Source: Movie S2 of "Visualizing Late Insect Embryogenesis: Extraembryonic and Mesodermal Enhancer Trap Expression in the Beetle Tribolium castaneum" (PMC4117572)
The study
The authors characterise three lines in which a piggyBac transposon carrying EGFP has inserted at random in the genome, so that nearby enhancers can drive EGFP. They film living embryos to record where and when each line is fluorescent, mainly in the second half of embryogenesis, when the egg's own cuticle blocks whole-mount staining.

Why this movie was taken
It is part of the basic description of line G04609. One dechorionated, otherwise untreated embryo is shown in side view, anterior left, dorsal up. The single channel (white) is EGFP, which is not targeted to any compartment and so fills nucleus and cytoplasm. The transposon's own 3xP3 promoter is an eye marker of transgenesis and can add signal in the nervous system. Each frame is a maximum intensity projection from a widefield microscope, 10 min apart, at 30°C, where embryogenesis takes about 72 h. The printed clock is minimum age in hours after egg lay (eggs collected over 4 h), 17.86 to 64.11. Scale bar 100 µm.

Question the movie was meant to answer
Where in the egg does EGFP appear in this line, when, and how do its distribution and brightness change over time?

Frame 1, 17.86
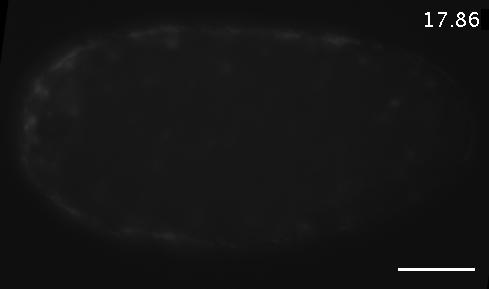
At this age a Tribolium egg normally contains four main parts: the yolk, an extending germband, the amnion covering the germband's ventral face, and the serosa, a thin epithelium of large, flat polyploid cells. The serosa begins as anterior-dorsal blastoderm, then spreads to enclose everything beneath the vitelline membrane. It secretes a cuticle that resists drying and also blocks whole-mount stains. In late embryogenesis the amnion opens near the anterior-ventral end, the serosa follows within minutes, and serosal contraction peels both layers back to the dorsal side before dorsal closure. This uncovers the beetle embryo; it does not pull it out of the yolk, as true katatrepsis does in bugs (PMC4786423). In this line, EGFP reports whichever cells fall under enhancers near the insertion, and the film asks which tissues those are and when they switch on. Because EGFP persists after it is made, fading will lag behind any promoter shutdown.

At 17.86 h the reporter is barely active, or has only just begun to accumulate. Faint, discontinuous signal lies at the egg surface, clearest around the anterior pole and along the dorsal side, with a few dim spots elsewhere. Flat surface cells seen edge-on would give such a rim, so serosa is the likeliest source, but yolk or eggshell autofluorescence could contribute at this level. No germband outline or segmental pattern is discernible, so the embryo proper shows no detectable expression yet.

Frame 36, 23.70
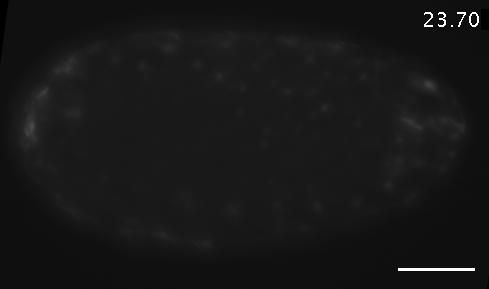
EGFP is beginning to accumulate in particular groups of cells, most clearly at the posterior. One patch near the posterior dorsal surface becomes distinct by about 20 h and brightens without moving far, consistent with continuing EGFP production in that place. Just below it, a faint mesh of spots and short streaks emerges from about 21 h and sharpens by 23.70 h. In other Tribolium embryos of this age, the germband is at or near full extension with its tail around the posterior pole, so these cells probably belong to the abdomen, although overlying amnion or serosa cannot be excluded in a projection.

Small foci also multiply along the flanks. Those nearer the ventral side form a loose, fairly regular row, a tentative hint of segmentally repeated expression in the germband. The dorsal foci are less ordered and could be yolk or serosal cells. The original rim behaves in two ways. At the anterior pole it brightens slowly and steadily, nearly doubling over the background around the egg, so some cells there are probably starting to make EGFP. Along the dorsal side it stays level, which leaves autofluorescence plausible there and gives no sign of serosa-wide activation.

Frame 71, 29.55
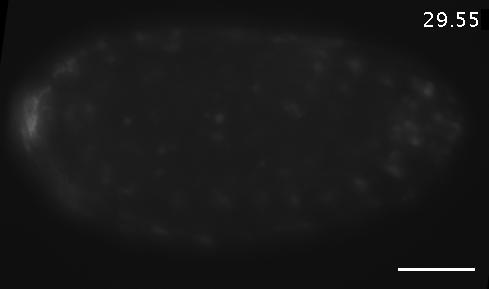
EGFP now builds up mainly at the anterior pole, where a narrow rim thickens into a broader, streaky patch that brightens gradually from 23.70 to 29.55 h. This continues the slow rise already under way there, so ongoing reporter production is likely and autofluorescence is an unlikely explanation. The cells could be anterior serosa seen edge-on, amnion just inside it, or head tissue beneath; a projection cannot separate them. A weaker, diffuse glow also develops along the anterior ventral flank, perhaps from deeper, out-of-focus cells.

The posterior cells hold their expression without a clear overall gain, while their streaks give way to spots, chiefly in the last hour, which suggests tissue rearrangement. The ventral row persists and nearly joins this posterior group, modestly supporting segmental expression in the germband. Mid-egg foci appear in different places from hour to hour, so they are probably in mobile yolk; wandering yolk globules with faint EGFP are known in other lines from this screen (PMC4786423). Nothing yet shows membrane rupture or serosal contraction.

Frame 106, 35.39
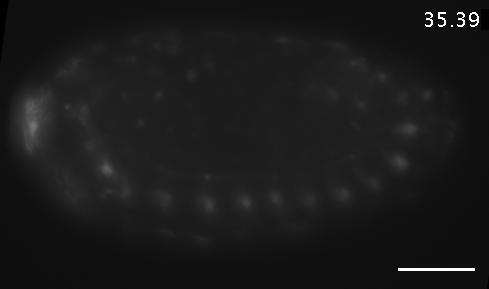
The germband now expresses EGFP in one cluster per segment, confirming the segmental pattern suspected earlier. The ventral clusters are faint at 30-31 h, distinct by 32.55 h and still brightening at 35.39 h, so the reporter accumulates in all of them over the same few hours. Meanwhile the posterior mesh resolves into discrete clusters that continue the row around the pole. The clusters lie between yolk and ventral surface, so segmental mesoderm is a good candidate, though neural or ectodermal cells, including 3xP3-driven ones, remain possible.

A second embryonic domain is just starting. From about 34.4 h a very faint line with one brighter dot lies about 35 µm dorsal to the thoracic clusters, and by 35.39 h it can be followed in part toward the abdomen, along the edge of the flank.

The head also switches on, as an oblique band with one bright focus from about 32 h. It lies well behind the anterior-pole patch, so that patch, which brightens more slowly, is more likely membrane (serosa or amnion) than head.

The trunk clusters drift roughly 20 µm toward a stationary head focus, perhaps as the germband begins to shorten. Its tail still appears to curve dorsally, so retraction is early at most, with no sign of membrane rupture.

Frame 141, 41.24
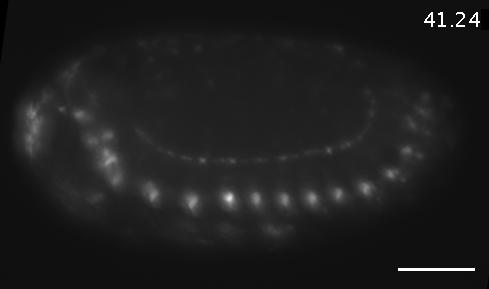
The embryo builds up the new domain along the dorsal edge of its flank. The line that was barely traceable at 35.39 h runs along much of the trunk by 37 h, is beaded by 39 h and is nearly continuous from behind the head to the abdomen by 41.24 h, so EGFP is accumulating in a thin row of cells. In insects generally, cardioblasts form such a row at the dorsal mesoderm edge, making heart precursors the best candidate. In Tribolium the cardioblast row lies beneath the epidermis and set back from its dorsal-most cells (PMC3828757), so the row would mark a line just short of the flank's true margin. Amnion or ectoderm near that border remains possible. The row moves about 20 µm dorsally while the segmental clusters hold their level, so the flank is widening toward future dorsal closure.

The clusters keep brightening, their cells probably segmental muscle precursors, and the head band resolves into several foci. Germband retraction is now clear: abdominal clusters pack from about 42 to 35 µm apart, and the tail leaves the dorsal side for the posterior pole. Faint patches ventral to the row may be limbs. The anterior cap turns granular but stays in place, with no sign of membrane rupture.

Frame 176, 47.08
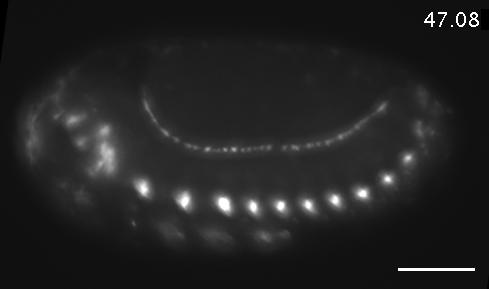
The cells of the dorsal row keep making EGFP, so the row brightens into a closely beaded single file of probable cardioblasts, with one small gap mid-trunk. Its anterior end climbs toward the dorsal side, and by about 43-44 h its hooked posterior end has straightened and swung rearward. The single-file arrangement strengthens the heart-precursor reading. Mid-trunk, the row has moved about 15 µm dorsally and lies some 70 µm from the segmental clusters instead of 50 µm, so the flank is still widening.

The clusters gain the most signal and look compact; they probably remain muscle precursors, but no fibres are visible. Abdominal spacing holds near 35 µm, so segment shortening has largely stopped. Ventral to the three widely spaced anterior clusters, three patches now stand out, fitting one leg per thoracic segment.

The anterior cap dims and frays into strands, perhaps because its probable serosal cells make less EGFP or spread out. It stays at the pole, with no sign of serosal rupture.

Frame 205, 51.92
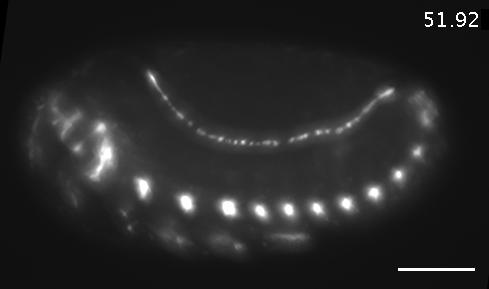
The flanks are extending over the yolk, and the ends of the embryo lead. The probable cardioblast row rises about 25 µm dorsally behind the head and 16 µm at the rear, but only 7 µm mid-trunk, gradually and without a jump. The row now lies nearly 90 µm from the segmental clusters, so the flank keeps widening as it would for dorsal closure. The cells brighten and stay in single file; the thickened row ends may partly reflect the row curving away from the viewer.

The trunk clusters remain compact and bright. Those behind the first shift rearward, up to about 15 µm, as spacing relaxes slightly, so the trunk lengthens a little after retraction.

The hindmost leg's patch becomes a narrow, rearward streak after about 50 h, probably limb elongation or alignment of cells inside it. Posterior terminal foci merge into one patch, and a head group sharpens into a streak.

The anterior-pole strands fade and lie slightly farther inward by 51.92 h. This could reflect early membrane movement, but rupture is not demonstrated.

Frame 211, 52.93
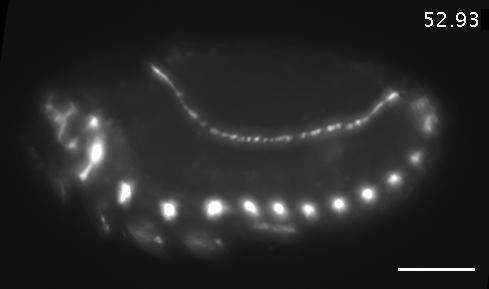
The membranes over the embryo most likely rupture anteriorly and begin to withdraw, squeezing the body as they go. The embryo stays nearly still until 52.59 h, so the earlier inward shift of the anterior strands probably wasn't rupture. By 52.76 h the thoracic clusters have slipped forward about 10 µm, and by 52.93 h some 20 µm. The anterior rim, present at 52.76 h, has largely disappeared ten minutes later, which shows that it belonged to a membrane, serosa or amnion, and not to the head. The tear itself is not resolved.

At 52.93 h the first two legs hang free and some 30 µm farther forward, while the body just behind them is pinched. The hindmost leg is pressed forward and dorsally against the anterior abdomen, and the ventral outline there is drawn in by roughly 10-20 µm. In other Tribolium embryos the retreating membrane edge squeezes and then rapidly clears the abdomen (PMC4786423), so this pinch probably marks the edge in passing. The squeeze would also push the trunk forward, an effect that weakens to about 10 µm in the mid-abdomen. The probable cardioblast row slides the other way, rearward by about 15 µm mid-trunk, and its front end bends, as if contracting serosa were pulling the attached flank back and dorsally. EGFP stays in the same cells; only their positions clearly change.

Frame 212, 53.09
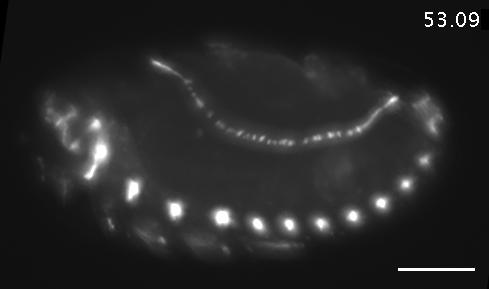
The membranes have now cleared the ventral side and gather over the back, and the squeezed body springs outward. Faint, folded-looking tissue appears along the dorsal side in two patches, one nearer the front and one nearer the rear. Contracting serosa would collect there from both directions, although amnion or yolk could also glow.

The forward slip is undone unevenly. The thoracic clusters move back only about 8-10 µm and stay well ahead of their starting places, whereas the mid-abdominal ones recoil by up to 20 µm, to or beyond theirs. The abdominal clusters also drop some 15-22 µm ventrally, carrying the hindmost leg with them, and the pinched outline behind the second leg bulges slightly past its level before the rupture. This rebound fits release from the passing membrane edge, with the abdomen filling the space the ventral membranes left. Its anterior segments spread slightly.

Behind the head, the probable cardioblasts shift about 18 µm dorsally and rearward, consistent with pull on the flank edge, while mid-trunk they shift only about 5 µm, slightly ventrally. The flank there stretches from about 90 to 105 µm, mainly because its ventral side descends. The head moves little, and the same cells keep their EGFP.

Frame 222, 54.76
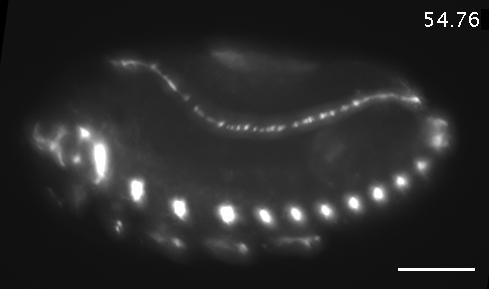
With the membranes withdrawn, the flanks resume spreading over the yolk, as expected for dorsal closure. The two folded dorsal patches have condensed into one compact body by 53.43 h, which then flattens and dims. Contracted serosa forming a dorsal organ would do this, though its entry into yolk isn't visible.

The probable cardioblasts remain in single file as the row's ends advance about 50 µm forward and 30 µm rearward. These ends progress gradually, but most of the mid-trunk rise, about 16 µm, comes after 54.43 h. A faint second strand meets the rear end, possibly the opposite flank's row.

The abdominal clusters rise up to 17 µm, so the earlier ventral bulge was temporary. Posterior spacing tightens from about 40 to 33 µm while the head and tail tip shift ventrally, suggesting ventral-side shortening or curling. The legs slide some 20 µm rearward, farther than their thoracic clusters, and so probably extend or swing back. EGFP persists in the same cell groups.

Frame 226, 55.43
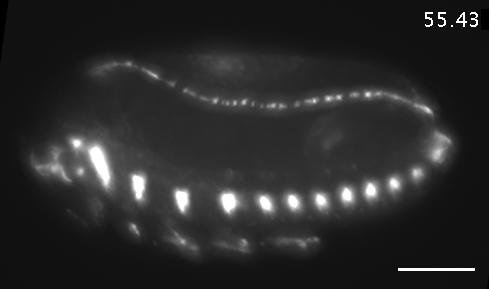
The flanks advance toward the dorsal midline and the embryo changes posture at the same time. Mid-trunk, the probable cardioblasts first dip about 5 µm, then rise with increasing speed after 55.10 h, roughly 30 µm overall and more than half of it in the last 10 min. The segmental clusters below also rise about 13-15 µm, so only about half of the row's ascent is flank widening (about 113 to 128 µm). The rest is whole-trunk movement.

Meanwhile the head and tail move ventrally and abdominal clusters pack slightly closer, flattening the body's arc. This strengthens the earlier suggestion of ventral shortening or curling, perhaps by early muscle activity, though no twitching can be resolved at this frame rate. The hindmost leg's tip stays put as the body wall rises, while the two foremost ventral appendage patches swing about 20 µm rearward.

The probable dorsal organ fades to a haze, as if sinking into yolk or dispersing. EGFP stays in the same cell groups, and the row remains single file.

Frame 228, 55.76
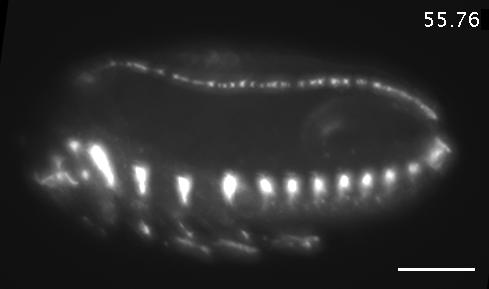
The embryo keeps lifting its trunk while the dorsal rim closes in, and now most of the movement belongs to the whole body wall. Mid-trunk, the probable cardioblasts rise about 27 µm at a steady rate, but the abdominal clusters below rise about 20 µm, so the flank widens by only some 6 µm (roughly 125 to 131 µm). Projection may hide some widening as the flank curves over the yolk.

The mid-trunk lag is being made up: the row's sag roughly halves, while its front slides about 15-20 µm forward and its rear tip dips slightly. Head and tail again move ventrally with little change in cluster spacing, favouring bending over further segment shortening. Faint spots and tails emerge below the abdominal clusters, perhaps ventral cells rolling into view rather than new expression.

The probable dorsal organ's haze weakens further. A faint curved outline in the posterior yolk sharpens, possibly developing gut.

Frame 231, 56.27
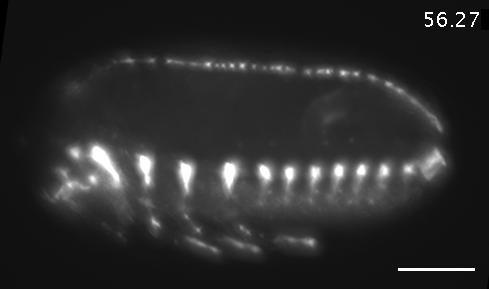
The flanks have nearly reached the dorsal midline, and their ascent is slowing. Mid-trunk, the probable cardioblasts rise about 24 µm, in steps that shrink from roughly 11 to 4 µm per 10 min, and their row straightens along the dorsal profile. The neighbouring segmental clusters rise about 17 µm, so whole-trunk movement still dominates. Apparent flank widening is only some 7 µm, but the margins may now be converging around the back, mostly along the line of sight, so completed closure cannot be judged.

The row also spreads lengthwise, its anterior cells moving about 11 µm forward and its posterior cells 14 µm rearward. The head and tail swing roughly 14 µm ventrally as the trunk rises, continuing the bend. Paler tails below the abdominal clusters lengthen toward the ventral spots; these could be elongating muscle precursors or ventral cells rolling into view.

The probable dorsal organ's haze is no longer distinguishable, having sunk, dispersed or been overlapped by the flank. EGFP remains in the same main cell groups.

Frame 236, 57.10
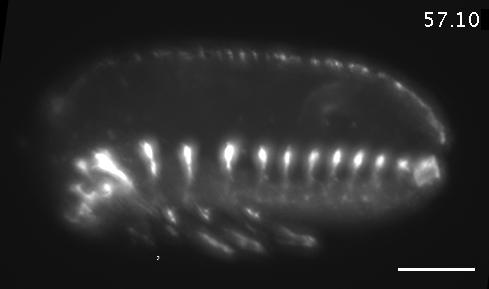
The whole flank is now being carried dorsally, and dorsal closure is probably ending out of sight around the back. The mid-trunk segmental clusters rise about 22-25 µm, about a third of it in the last 10 min, while the probable cardioblasts rise only some 14 µm. The apparent flank width therefore falls by about 10 µm, as expected if the margin is turning over the back, though a slight roll of the embryo would look similar. In the last 10 min the anterior and middle row dims and its beads become short transverse streaks. Cells passing over the dorsal edge, spreading toward the midline or moving during the stack could explain this, so it doesn't show that EGFP production has stopped.

The head bends ventrally and rearward, its lowest foci by almost 30 µm, and the proximal leg patches shift rearward and dorsally. The tail tip moves about 10 µm ventrally and slightly forward, continuing the curl. The trunk clusters become slimmer and more spindle-shaped, modestly supporting muscle precursor elongation, although tilting could contribute.

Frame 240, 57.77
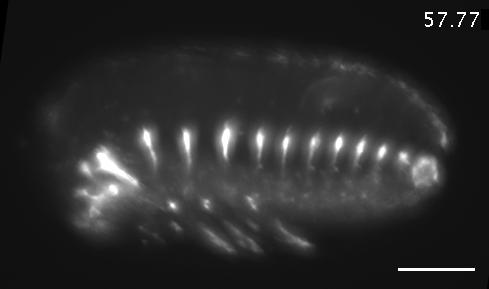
The flank keeps rising round the egg after its leading margin has reached the back. Mid-trunk clusters climb steadily by about 20 µm, less toward the rear, while the tail tip barely moves. The probable cardioblast row breaks up into faint smears and a broader, granular band, starting anteriorly and then reaching the rear. Segmental clusters stay bright, so general bleaching doesn't explain this; the cells are probably converging with the opposite row, sinking beneath epidermis or passing out of view. Fusion isn't visible, and embryo rolling could contribute.

The clusters lengthen and slim, clearest in the third, as differentiating muscle precursors would, though no fibres are resolved. Proximal leg patches rise 11-14 µm but the leg tips do not follow. The hindmost leg's forked signal narrows to a single steeper streak as its tip drops slightly, suggesting leg extension or internal cell alignment. The head shifts rearward by some 5-10 µm. The curved outline in the posterior yolk stays put as the wall passes it, supporting an internal structure such as gut.

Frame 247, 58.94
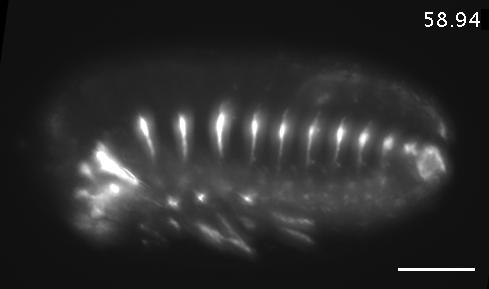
The flank keeps sliding dorsally while the trunk lengthens. Mid-trunk clusters rise about 15-20 µm, and the tail, previously curling ventrally, now lifts about 11 µm and shifts rearward by some 7 µm. Anterior clusters move slightly forward and the rear ones rearward, so the abdominal packing relaxes; the head hardly moves.

Several clusters grow slender dorsal as well as ventral tips, becoming two-ended spindles. Muscle precursors extending toward attachment sites would do this, although no striations or attachments are resolved.

The hindmost leg's signal opens into two nearly parallel strands between 58.10 and 58.27, as the proximal patches of the last two legs become compact. This abrupt, shared change suggests limb rotation or muscle contraction. The earlier narrowing to one streak therefore probably reflected overlapping strands, either within one leg or from opposite legs.

The probable cardioblast row fades further, leaving a faint posterior arc, consistent with passing from view or sinking beneath epidermis; closure remains unresolved.

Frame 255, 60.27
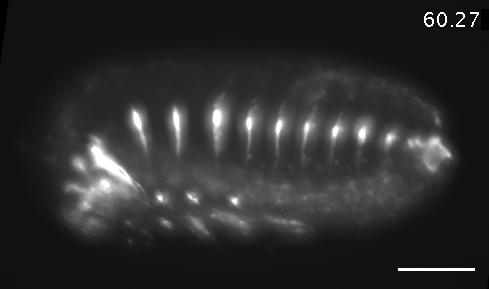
The body wall's dorsal slide is ending: mid-abdominal clusters rise only about 3-6 µm, against 15-20 µm before. Thoracic clusters rise about 8-10 µm and the tail about 12 µm. The trunk still lengthens, as anterior clusters and head move 8-12 µm forward and the tail about 5 µm rearward.

The proximal leg patches advance some 10-18 µm, farther than their clusters. The hindmost leg's two strands draw together by 59.44, and the lower one shrinks to a faint short remnant that still lies beside the upper at 60.27. The long strand ahead of them breaks up and is lost by 60.27. The legs are probably rotating or folding against the body.

Some clusters briefly round up while neighbours stay slender, most recently the third and eighth. Muscle contraction could do this, though focus or movement during a stack could too. Thin dorsal extensions persist, and the head band tapers into fine parallel strands, fitting muscle fibres or tendons.

Faint ventral abdominal spots look more granular; neural or epidermal cells are possible. Closure remains unresolved.

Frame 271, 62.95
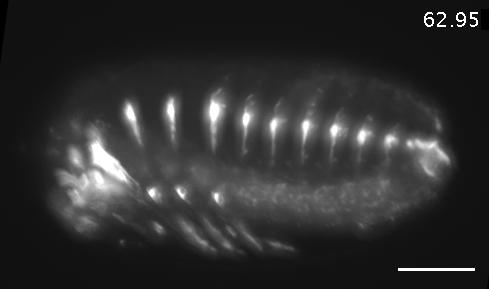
The embryo is now moving its own body and rearranging its legs, probably through working muscle. At 61.11 h many trunk clusters briefly look broad and smeared, then recover their slender shape. The embryo therefore moved during that stack, and the earlier "rounding up" may partly be the same effect.

The legs change most between 60.77 and 61.11 h, when a lengthwise zigzag of strands becomes several oblique, nearly parallel streaks that persist. The proximal patches advance about 10, 14 and 22 µm from first to third, suggesting the legs swing forward at their bases into a tucked posture.

The dorsal slide has stopped along the abdomen but not in the thorax: the thoracic clusters still rise about 9-13 µm over 2.7 h, the mid-abdominal ones hardly move, and the eighth drops about 4 µm. Short dorsal side branches become clearer on several clusters, fitting muscle attachment, though no striations are resolved.

The granular band along the ventral abdomen brightens modestly; epidermal or neural cells remain candidates, including 3xP3-driven ones. Head foci enlarge and shift forward late, perhaps with head movement. The posterior gut-like outline fades.

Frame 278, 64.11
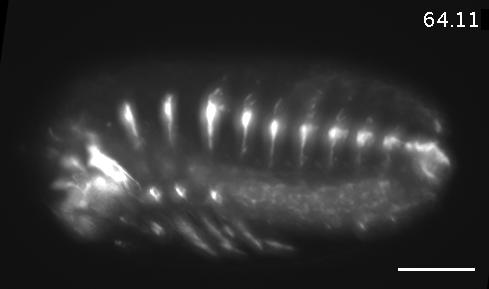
The embryo now moves in repeated bouts and returns to its resting shape each time, as working body-wall muscles would make it do. At 63.11 h the thoracic clusters leave ghosts about 15-20 µm to their rear, so the trunk shifted while the stack was being taken. A weaker smear follows at 63.61 h, and at 63.95 h the clusters look broad and doubled before regaining their slender form by 64.11 h. The proximal leg patches stay much sharper, so the trunk probably shifts against the folded legs, unless their planes were imaged at a different moment. Because these are movement smears, they cannot show whether the labelled cells themselves shorten.

Net change is small: trunk clusters end within about 5-7 µm of their starting places, and the legs keep their tucked posture. The head band sinks about 7 µm, and the anterior head foci rearrange into a fan of streaks in the last 20 min, perhaps moving mouthparts or muscles.

EGFP persists in the same probable muscles, legs, head and tail. The cardioblast row remains undetectable, leaving closure unresolved.

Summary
The inserted EGFP works as a live marker of several tissues, whose cells then reveal the embryo's movements. Expression begins almost absent (17.86 h). It appears posteriorly by 20-24 h and rises slowly at the anterior pole, probably in the covering membranes, from before 23.70 h. One cluster per segment is distinct by 32.55 h. A single-file row of probable cardioblasts is first traceable along the flank's dorsal edge at about 34.4 h and nearly continuous by 41.24 h, as the germband retracts.

Around 52.6-53.1 h the body shifts abruptly. The anterior rim disappears, the body behind the second leg is briefly pinched (52.93 h), and the abdomen rebounds within 10 min. Folded tissue then gathers dorsally, condenses and fades. This fits membrane rupture and withdrawal into a serosal dorsal organ, although the tear was never resolved. The flanks then spread over the yolk, with the row's ends ahead of its middle. The row reaches the dorsal profile at about 56-57 h and fades from view. The clusters lengthen into spindles, probably muscle, the legs tuck, and the trunk moves in bouts by 61-64 h. Closure itself was not visible.

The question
The movie answers this clearly for the main pattern, but only partly for cell identity and true expression level. EGFP is barely detectable at 17.86 h. By 47.08 h it marks ten trunk clusters, one per segment, the beaded dorsal row, head, limb patches, tail and a fading anterior cap. At 54.76 h the same embryonic domains are rearranged and mostly brighter; by 57.77 h the row has thinned to a granular dorsal band while spindles, head and tail stay bright. At 64.11 h these persist, and granular ventral abdominal signal has grown. Later work with this line uses it to mark cardioblasts and segmental domains (PMC4786423), which supports the heart reading of the row but leaves the segmental cell type open. Projection, saturation of the clusters, movement and EGFP persistence prevent firm statements about promoter shutdown, and 3xP3 could contribute.

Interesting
1. The segmental cells become two-ended spindles with thin ventral tails and dorsal side branches (57.77, 64.11 h), largest in the probable third thoracic segment. A Tribolium abdominal segment has about 29 body-wall muscle fibres (PMC6469426), so each cluster could be one or a few identified muscles; chordotonal organs are an alternative. Muscle is moderately likely. Test with muscle-myosin and neuronal reporters, or antibody on dissected embryos.

2. The dorsal margin advances unevenly: at 54.76 h its ends lead while mid-trunk sags, then that part catches up by 56.27 h. Serosal pull may act mainly at the ends, or yolk may resist centrally. The shape is certain, the cause a guess. Laser-cut the margin or serosa and measure recoil.

3. The trunk smears in bouts (63.11-63.95 h) while the proximal leg patches stay sharper. Body-wall muscles may become active independently of the tucked legs, but stack timing could explain this. Confidence is low. Film one plane at several frames per second, with and without blocking neuromuscular transmission.

